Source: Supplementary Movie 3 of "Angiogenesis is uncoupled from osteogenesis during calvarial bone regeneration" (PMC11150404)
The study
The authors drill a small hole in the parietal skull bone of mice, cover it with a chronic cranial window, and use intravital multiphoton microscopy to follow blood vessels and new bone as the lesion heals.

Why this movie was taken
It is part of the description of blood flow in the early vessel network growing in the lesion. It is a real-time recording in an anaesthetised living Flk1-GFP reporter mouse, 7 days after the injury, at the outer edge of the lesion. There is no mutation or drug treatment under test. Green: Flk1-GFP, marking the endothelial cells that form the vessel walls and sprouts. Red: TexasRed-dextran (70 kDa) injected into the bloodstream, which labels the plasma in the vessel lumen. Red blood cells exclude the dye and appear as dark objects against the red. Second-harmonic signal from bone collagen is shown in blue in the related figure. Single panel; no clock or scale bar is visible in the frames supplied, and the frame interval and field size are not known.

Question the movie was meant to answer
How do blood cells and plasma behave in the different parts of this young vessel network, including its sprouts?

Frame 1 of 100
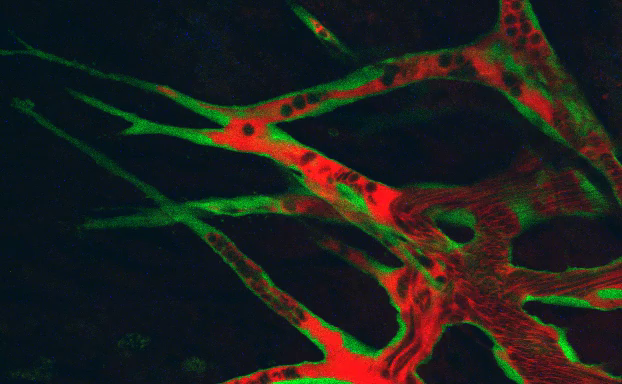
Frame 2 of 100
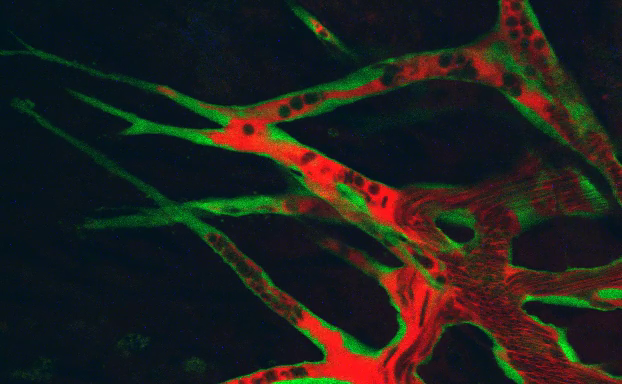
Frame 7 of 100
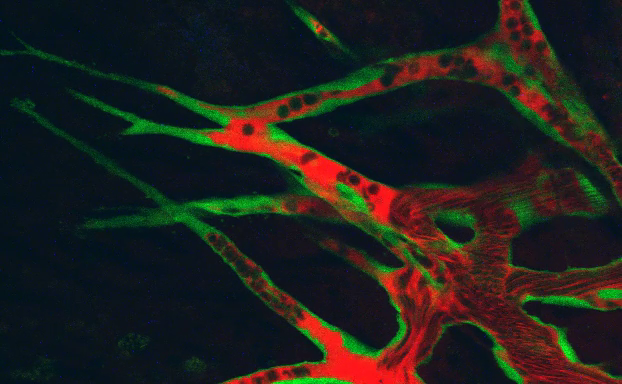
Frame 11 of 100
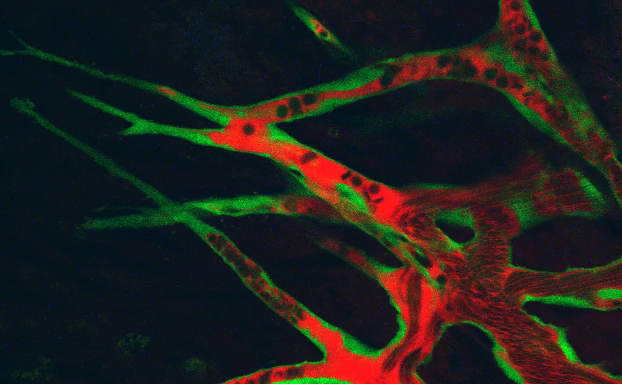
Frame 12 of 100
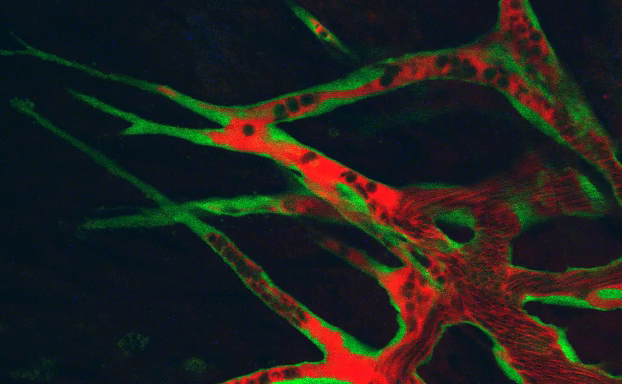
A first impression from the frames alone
Blood held in sprouts and stalled branches rocks at one rhythm, and the movement fades toward the long sprout's tip. Frames: the open end of the long sprout's column steps back and forth by about a third of a cell, while cells near its distal end hardly move. The notes found the same dominant rhythm (about 0.44 cycles per frame) in held blood at several sites, with walls nearly still. Established: an incompressible fluid in a rigid, sealed tube cannot move in and out. Inference: the sprout stores or passes a small volume along its length, through a compliant wall, squeezable cells, a leaky wall or an unseen outlet. Held sprout blood would then be a passive gauge of wall mechanics, and rocking could mix plasma near the base without through-flow.

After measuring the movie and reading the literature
Trapped blood in one sprout pulses less tipward
In one living mouse, red cells packed in one closed new vessel sprout are nudged to and fro by a rhythm also seen in neighbouring vessels, most at the open end and hardly at all near the closed end, and the apparent delay along the sprout comes from the microscope's line-by-line scan.

The limits first. The fade is clean in one of four side pockets. A second, the side vessel, fades but leaves the field and is not shown to be blind. The horizontal sprout moves more away from its likely base than near it, the opposite pattern. The fourth is too noisy. Wall breathing was not seen, and my test could not have seen the amount needed. Everything comes from one animal.

What remains is solid for one sprout. The source paper says red cells trapped in blind sprouts are stationary and moved only passively by nearby circulation. In the long sprout the open end of the column moves with amplitude about 0.9-1.0 px at an apparent 0.44 cycles per frame, the middle about 0.4 px, and the last cells 0.06-0.16 px, within noise. Artificial shifts put into the same windows are recovered, and a second tracker and both movie halves agree. The curve has a dip and does not tell a linear from an exponential fall.

The rhythm is undersampled. Phase changes by up to 200 degrees along the sprout, which looks like a slow wave. Yet phase follows image row in other vessels too. Taking all 18 of 41 windows above noise, 17 fall within 30 degrees of the prediction for 2.44 cycles per frame when direction of motion is ignored; no other alias does better than 6. With direction kept, 15 agree and three do not. Weak pixel-level fits in the lower and right field disagree as well. On balance, rows recorded later catch the same fast pulse later. Corrected, the long column moves together within about 20 degrees. The first reader's 0.44 is thus an alias, and correcting scan time strengthens the shared rhythm. The other 23 windows show no rhythm above noise, so it is shared by several vessels, not all.

The cause is inferred. A slightly elastic, sealed tube under a pulsing pressure would show simultaneous motion declining to the closed end; half a percent change in lumen area would do. Red-cell re-packing with plasma counter-flow, a leak or a hidden outlet are not excluded. Heartbeat is likelier than breathing from published rates, but no clock exists to decide.

Movie 4 shows the same network with part of the rhythm, but not the long sprout, and its phase test failed. Figure 3 and the supplements read contain no depth profile or phase. Searches found none elsewhere. Mixing and wall stiffness are untested. This is a modest addition and a caution against reading scan delay as biology.

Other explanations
1. Red-cell re-packing or rotation with counter-flow of plasma, wall not storing volume (about 14%): not excluded; plasma is untracked.
2. Viscous pressure wave damped along the sprout (about 7%): predicts about 100-130 deg of true lag; the raw lag of up to 200 deg matches the scan seen in other vessels, leaving under about 20 deg. This depends on the alias being right.
3. Leak or hidden outlet (about 6%): reply to reviewers says dextran leaks within 1-2 h; no net passage of cells is seen, leak not measured.
4. Tracker bias, bleed-through or video compression (about 4%): injection, bleed correction, second tracker and split halves agree; re-encoding was not simulated.
5. Tissue or focus motion (about 2%): drift 0.01 px, walls still.
6. Shear-driven eddy at the mouth (about 2%): would die within about one diameter (established fluid mechanics); motion extends about 100 px.

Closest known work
Nearest: PMC11150404 (opened, the source): same movie, same passive movement of trapped cells. Left as new: the shared rhythm, the fade along one sprout, and the scan-alias correction.
PMC12822393 (opened, passages): cortical flow and diameter pulsatility in mice under anaesthesia; same class of pulse, perfused brain vessels, not blind sprouts.
PMC7603353 (opened, passages): zebrafish; blood flow deforms endothelial membrane in lumen formation; no trapped-cell rocking.
PMC4401640 (opened, passages): mentions low or oscillatory flow in remodelling segments; no depth profile.
PMC6045577 (opened, passages): sprouting in wounded mouse cornea; cell movement used only for flow direction.
PMC11841990 (opened, no match for the terms): hydrostatic pressure in zebrafish sprouts.

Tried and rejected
A true 0.44 cycles/frame rhythm and a true travelling delay (rejected by row phase). Drift, repeated frames, bleed-through and low tracking gain as causes of the fade. Wall breathing: nothing seen, and the injection test shows the test is blind at the size needed. Fade as a general rule: not carried, because the horizontal sprout disagrees and the dim sprout is too noisy. Branch as a second example: isolated round cells may be adherent and plasma is featureless. Linear against exponential profile: undecided. Movie 4 phase test: failed.

